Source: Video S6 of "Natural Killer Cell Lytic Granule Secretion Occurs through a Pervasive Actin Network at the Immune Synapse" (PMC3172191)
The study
The authors use several kinds of light and electron microscopy to examine filamentous actin at the immunological synapse of human natural killer (NK) cells, and how it relates to the secretion of lytic granules.

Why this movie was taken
It looks at synaptic actin at a time after activation when granule secretion is being studied. An NK-92 cell (human NK cell line) expressing GFP-actin sits on glass coated with antibodies to NKp30 and CD18, which activate it in place of a target cell. No inhibitor is mentioned. Live TIRF microscopy shows only the thin layer nearest the glass. Top: the GFP-actin image (green). Bottom: a grey surface plot of the intensity, with height as pixel intensity (0 to 255) over a field of 280 by 218 pixels. Imaging starts 10 min after activation at 2 frames per minute (30 s apart); 10 frames. No clock or scale bar is visible in the frames supplied.

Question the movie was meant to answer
How does the GFP-actin signal across the contact area compare from frame to frame over these few minutes?

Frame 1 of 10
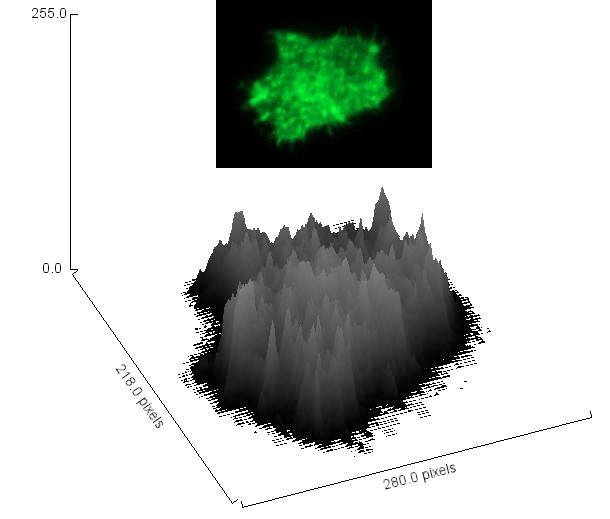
The NK-92 cell has spread flat against the glass and built an actin-rich synapse, treating the antibodies as if they were a target cell. NKp30 is an activating receptor, and CD18 is the β2 chain of integrins such as LFA-1, so together they supply killing and adhesion signals. In NK cells generally, these signals drive Arp2/3-dependent branching of cortical actin, which spreads the contact; lytic granules then gather at the microtubule-organizing centre, move to the synapse and fuse with the membrane to release perforin and granzymes. To fuse, a granule must get past the cortical actin, and the older picture had actin forming a peripheral ring around a cleared centre [PMC3540402]. Ten minutes is early for release: in NK-92 cells on these antibodies, exocytosis was later reported from about 15 min and mostly after 30 min [PMC5835143]. The movie therefore asks whether actin is opening as secretion becomes possible.

Ten minutes after activation, GFP-actin occupies the whole footprint, and the centre is brighter than the outer zone, so there is no large central crater. Bright foci sit among dimmer gaps, suggesting a dense but uneven meshwork; the broadest sparse zones lie off-centre, one behind a pointed corner and one near the corner with a curved process. Fine spikes at the margin are probably filopodia or retraction fibres. GFP-actin also labels monomers, and TIRF brightness rises where membrane lies closer to the glass, so peaks need not be purely filament density. Granules are unlabelled, so secretion itself cannot be seen.

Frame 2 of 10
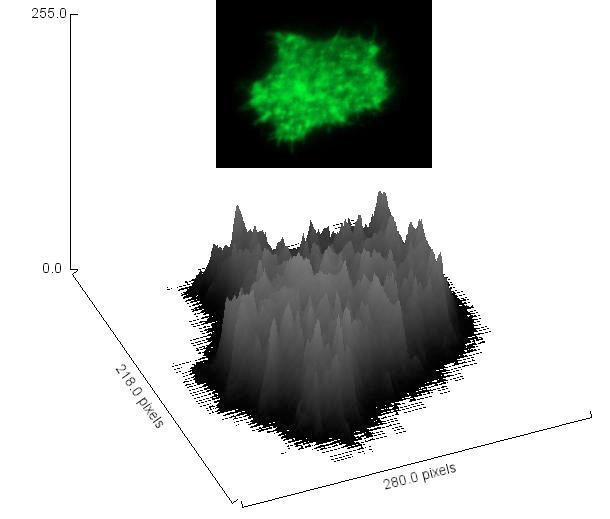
The synapse holds its overall form while a few local patches of its actin change density. Over 30 s the footprint and its corners barely move and total GFP-actin stays within 1%, so the cell is neither spreading nor retracting appreciably; integrins engaged by anti-CD18 probably help anchor it. GFP-actin still fills the centre, and no large clearing opens.

The clearest change is behind the pointed corner, where a sparse zone fills in and becomes about half again as bright, while actin beside the concave margin and in the interior next to the long straight edge dims by roughly a quarter. Most of the finer pattern survives: the majority of bright foci are still at or very near their previous places, so the mesh is edited locally and not replaced. Assembly or sliding of filaments into the sparse zone would explain its filling, though membrane pressing closer to the glass could add to it. If such sparse zones are real thin spots, they might offer granules temporary access to the membrane, but this frame pair cannot test that.

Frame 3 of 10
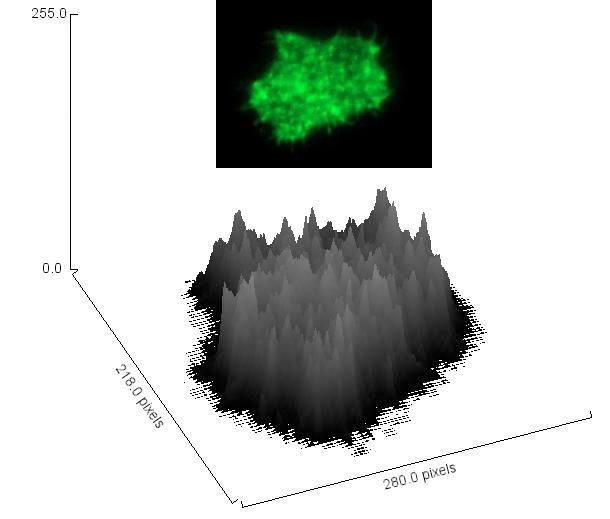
The synapse keeps its actin sheet in place while patches within it again gain and lose density, with no progressive clearing of the centre. Along the concave margin, the actin that had just thinned recovers by about a third, seen as taller peaks on that edge of the surface plot. A zone inside the corner with the curved process dims by about a quarter, and the interior behind the pointed corner gives back part of its gain. Total signal changes by only about 2%, so gains and losses roughly balance, which fits ongoing remodelling better than the start of one large opening.

A focus at the corner with the curved process persists; the tilt of the plot makes it look like the tallest peak, but the TIRF image shows denser actin in the interior and at the pointed corner. It may be an actin-rich site that is continually renewed, perhaps held near integrin contacts, or a place where membrane presses closer to the glass. The curved process at that corner is now more obvious, probably a filopodium or retraction fibre that has extended or swung into the TIRF layer. The cell therefore remains active at its edge without measurably enlarging its contact.

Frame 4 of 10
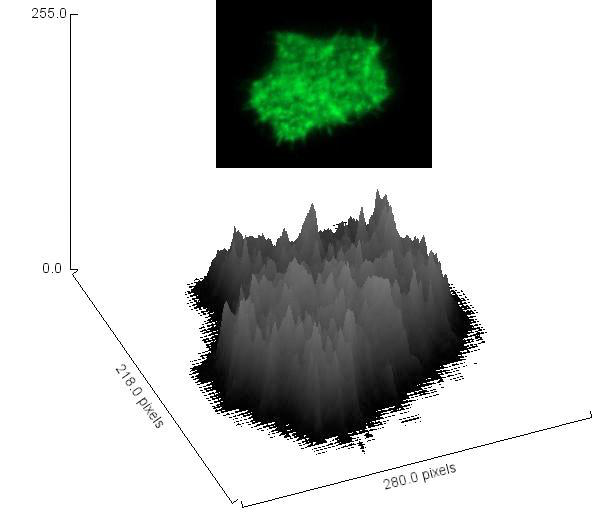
The NK cell keeps its synapse covered with actin while GFP-actin falls slightly across the contact and one margin site gains. Total signal drops by about 5%, most strongly at the pointed corner and in the interior nearby, which dim by a fifth to a quarter, and the peak at the other end of the concave margin also shrinks. Against that fall, a peak in the middle of the concave margin grows by about a fifth or less, and actin inside the corner with the curved process brightens. This mix favours turnover or redistribution within the meshwork over one-way clearance, since the centre remains filled and the outline barely moves. The fine texture stays as sharp as before, so defocus is a poor explanation for the general dip; brief filament loss, bleaching, a change in illumination or a slight lift of the membrane remain possible.

The fall of some marginal peaks weakens my earlier suggestion that they are continually renewed sites. The focus at the corner with the curved process remains, as does a dense patch just inside the long straight edge, perhaps because adhesion or sustained nucleation maintains them. The curved process is less conspicuous, so it has probably retracted or lifted out of the TIRF layer, while the cell body stays anchored.

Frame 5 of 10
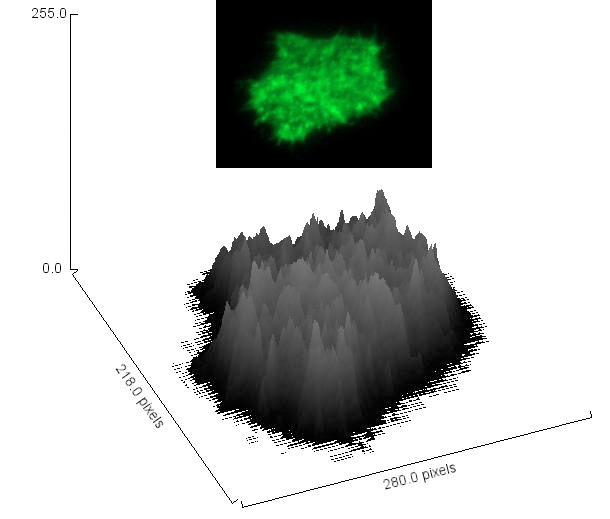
The NK cell still keeps actin across the whole synapse two minutes into the recording, and total GFP-actin rises by about 7%, more than recovering the dip of the previous interval. Bleaching therefore does not explain that dip, and the mesh has not begun a steady loss. The peak on the concave margin falls back to about its height of a minute ago. Such a rise and fall fits a local burst of filament assembly followed by disassembly or dispersal, although the membrane there could also have lifted from the glass. Actin near the rounded end of the long edge brightens by about a third, while the interior behind the pointed corner dims by about a fifth. The focus at the corner with the curved process holds its brightness, so some sites seem to keep dense actin longer than others.

Inside the contact, many fine spikes have merged into broader mounds, and the GFP-actin foci look more smeared. Filaments may be bundling, but the faint fringe around the cell has also brightened by about a quarter, so slight defocus could explain much of this smoothing. That fringe should therefore not be read as renewed spreading. The centre and corners hold, so any openings available to granules would have to be small, below what this view resolves.

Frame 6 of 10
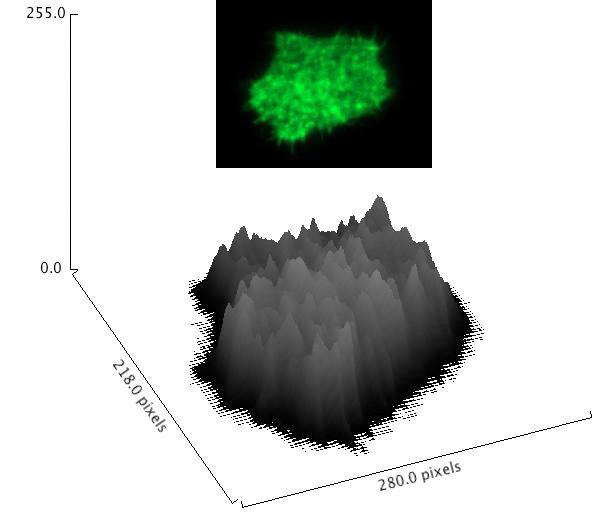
The NK cell still maintains a continuous actin meshwork across its synapse two and a half minutes into the recording, with local density shifting inside an anchored footprint. GFP-actin rises by about a fifth in the blunt lobe and in the interior beside it, while the rounded side loses a similar fraction; the total changes by under 2%, so this is a shift of density within the contact and not a net loss. Filament turnover or sliding would explain it, though opposite tilts of the membrane could contribute.

In the TIRF image, GFP-actin again forms distinct small foci separated by dimmer gaps, including across the centre. This quick return of fine texture makes slight defocus a better explanation than filament bundling for the smearing in the previous frame. The focus at the corner with the curved process persists. The surface plot has been rendered differently here, so its overall smoothness should not be read as actin loss or a coarser network. Fine protrusions remain around the margin without net spreading. The centre has not cleared, so any granule release at this stage would probably have to occur through small gaps in the meshwork, which this view cannot confirm.

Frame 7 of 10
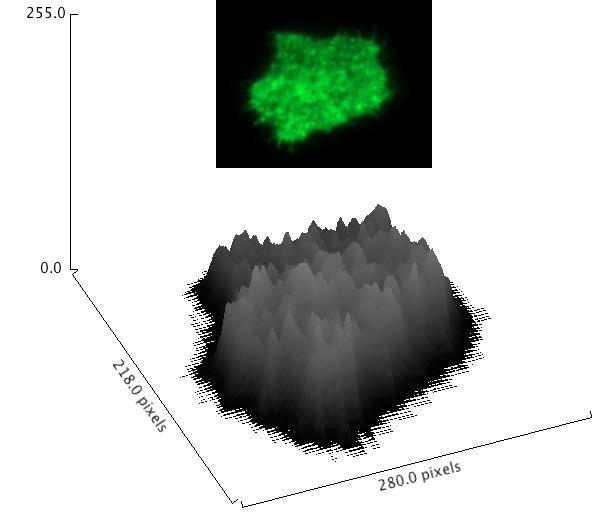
Thirteen minutes after activation, the NK cell still holds a filled actin synapse, with sites gaining or losing actin inside the same anchored footprint. The largest gain is at the rounded end of the long straight edge, where GFP-actin brightens by more than a quarter and reverses most of its last loss. One interior peak behind the pointed corner also becomes slightly taller and splits at its tip. Over the same 30 s, the dense patch inside the long edge dims by about an eighth, and the focus at the corner with the curved process drops by about a tenth and broadens. Opposite changes at different sites cannot come from uniform bleaching, and total signal rises by about 1%, so local filament turnover or redistribution is likely, though membrane height could contribute.

The texture is again slightly softer and the faint fringe brighter, so mild defocus probably explains some of the flattening, but not the gains. A site that loses and regains actin within a minute suggests that the mesh fluctuates around a set density there. Dim gaps remain small and scattered, with no central clearing.

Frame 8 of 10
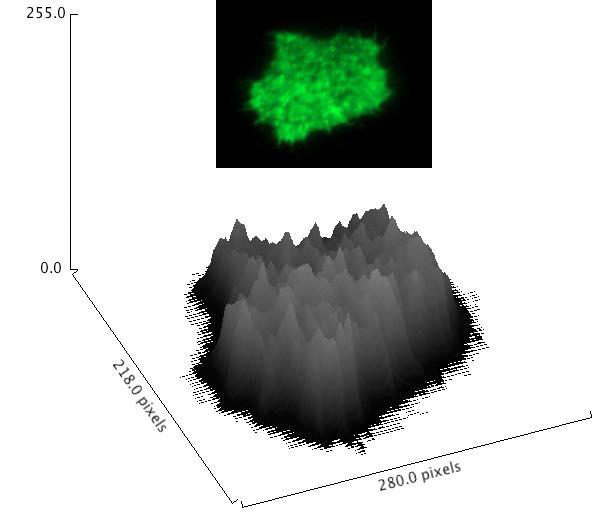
The NK cell keeps redistributing actin within an anchored synapse three and a half minutes into the recording, and it opens no central clearing. The strongest gain lies between the pointed corner and the near end of the concave margin, where GFP-actin becomes about half again as bright, and a sharp peak reappears at that end of the concave margin with a gain of about a fifth. The dense patch inside the long straight edge also recovers to its earlier brightness, seen as a broad mound rising on the surface plot. The interior peak that had just split at its tip is now a single, narrower point and about a sixth dimmer, and the rounded end of the long edge loses about as much, giving back its latest gain.

These gains and losses at different places in one step again argue against simple bleaching. Local nucleation balanced by disassembly, probably with some sliding of filaments, would explain them, although membrane height could add to the signal. The split tip therefore looks like a passing fluctuation, whereas the patch by the long edge repeatedly returns to the same place. Slender protrusions at the blunt lobe are less evident, probably retracted or lifted from the glass, while the main contact holds. Any gaps usable by granules remain small and unproven.

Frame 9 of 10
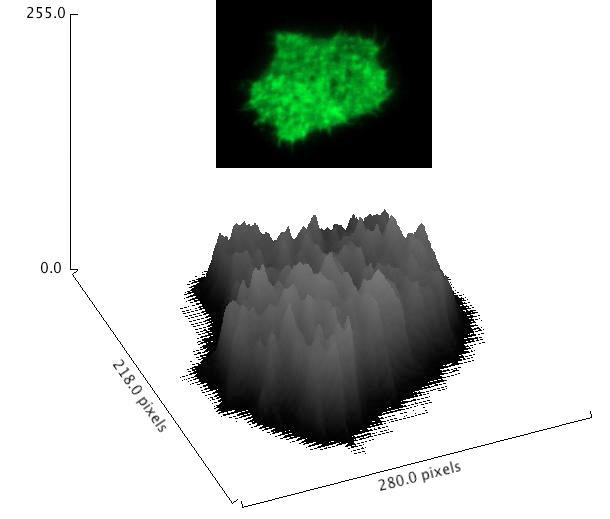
The NK cell keeps its synapse filled with actin four minutes into the recording, but the meshwork thins abruptly at one small off-centre site while a neighbouring dense patch holds. There GFP-actin falls by about a quarter in 30 s, to roughly 40% below the typical level at its dimmest point, making a deeper notch on the surface plot. The frame is as sharp as the last, so this is not defocus. The site covers under 1% of the contact and keeps signal, so it is a sparser spot and not a cleared hole.

Elsewhere, actin along the concave margin rises by about a quarter, so the sharp peak at its end, which keeps its own brightness, now merges into a ridge. The pointed corner dims by about a quarter and a new peak stands at the rounded margin. The patch by the long edge has stayed brighter than the interior average in every frame so far, perhaps through continued nucleation or close membrane contact. Local disassembly or contraction could thin the mesh beside it; so could membrane lifting, since uneven membrane can mimic actin-poor areas at NK synapses [PMC5835143]. Whether granules use such areas is untested here; the anchored outline shows no retraction.

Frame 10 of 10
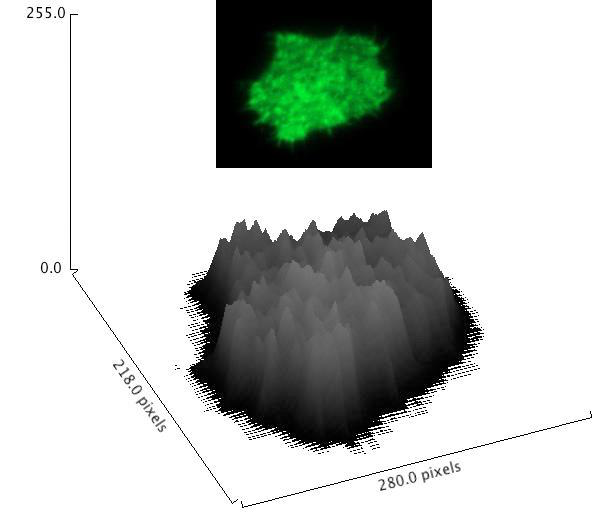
The NK cell ends the recording, about 14.5 minutes after activation, with actin still filling its anchored synapse, and the thin spot from the last interval has closed instead of growing into a clearing. GFP-actin there rises by about half in 30 s, back to the level of its surroundings. The softer texture and brighter fringe show mild defocus, but blurring of that size would fill only a small part of the dip, so filaments probably grew or slid back in, or lifted membrane settled again. The mound beside it persists with a flatter top, which defocus may explain.

Across four and a half minutes, the contact area and overall coverage stay similar and total signal drifts up by less than a tenth, consistent with a meshwork near steady state. The blunt lobe slowly gains about a third, while the pointed corner and the corner with the curved process lose about an eighth to a sixth. Super-resolution imaging of older NK-92 synapses on the same antibodies shows gaps that continually open and close in a globally stable mesh, independently of granule position [PMC5835143]. This cell fits that picture on a coarser scale. It shows no large central opening, although the recording ends at about the time release was first reported in that work. With granules unlabelled and small gaps unresolved, passage through the mesh cannot be shown here.

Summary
An NK cell activated through NKp30 and β2 integrin builds a flat, adherent synapse lined with cortical actin. Lytic granules must pass this layer to fuse with the membrane. Here the synapse was already spread at 10 min, and GFP-actin filled it, centre included. From 10 to 14.5 min the cell neither spread nor retracted appreciably, probably because engaged integrins anchored it. Local actin intensity kept shifting within a pattern that largely persisted: a sparse zone behind the pointed corner filled by 10.5 min, a peak on the concave margin grew by 11.5 min and fell back by 12 min, and a small off-centre spot thinned by about a quarter at 14 min and refilled by 14.5 min. Such opposing changes fit filament turnover or redistribution near steady state, although membrane height can also alter TIRF intensity. No large central clearing formed. Granules are unlabelled, so passage through small gaps remains a guess. In NK-92 cells on these antibodies, exocytosis was later reported from about 15 min and mostly after 30 min [PMC5835143], so this recording covers the approach to secretion and perhaps its start.

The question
GFP-actin covers the contact similarly in every frame: outlines of successive frames overlap by about 97%, the centre stays at least as bright as the outer zone, and total signal stays within about 10% of its starting value. It dips by 5% at 11.5 min, recovers, and ends 9% higher (5% higher away from the margin), with mild defocus probably adding some of the rise at the edge. Net bleaching or actin loss is therefore not seen; the lower peaks at the end of the surface plot reflect its altered rendering from frame 6 and real dimming at a corner that the tilted view exaggerates. At each 30 s step about two-thirds of the bright foci are still in place, and more than half of the foci of the first frame have one at the same place in the last, well above chance. Frames 1–2, 4–5 and 8–10 show local changes best. The movie answers the question clearly for this one cell at this resolution, but not for gaps of granule size.

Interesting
1. A dense actin patch just inside the long straight edge is present in all ten frames, about 30–50% brighter than the interior average. Most actin foci in super-resolved NK-92 synapses last under a minute, with about 3% lasting many minutes [PMC5835143], so this may be a zone where foci keep forming. It could mark sustained nucleation or close adhesion. Confidence is high for the patch, low for its cause. Faster TIRF with a membrane dye, Arp2/3 and talin markers would test this.

2. Actin shifts slowly between regions: the blunt lobe gains about a third over the recording, while the corner bearing the curved process and the pointed corner lose about an eighth to a sixth. Adhesions or protrusion bases may have disassembled at the corners, or the membrane may have tilted against the glass. Confidence is moderate for the shift, low for its cause; interference reflection microscopy with an integrin marker could separate these.

3. A thin spot opens at 14 min and closes within 30 s, faster and deeper than other changes in the interior at that site, and defocus cannot account for it. It could be a short-lived gap in the mesh or a brief lift of the membrane. Confidence is high for the dip, low for any link to granules. Imaging every few seconds with a membrane dye and pHluorin-LAMP1 would show whether a granule fuses there.

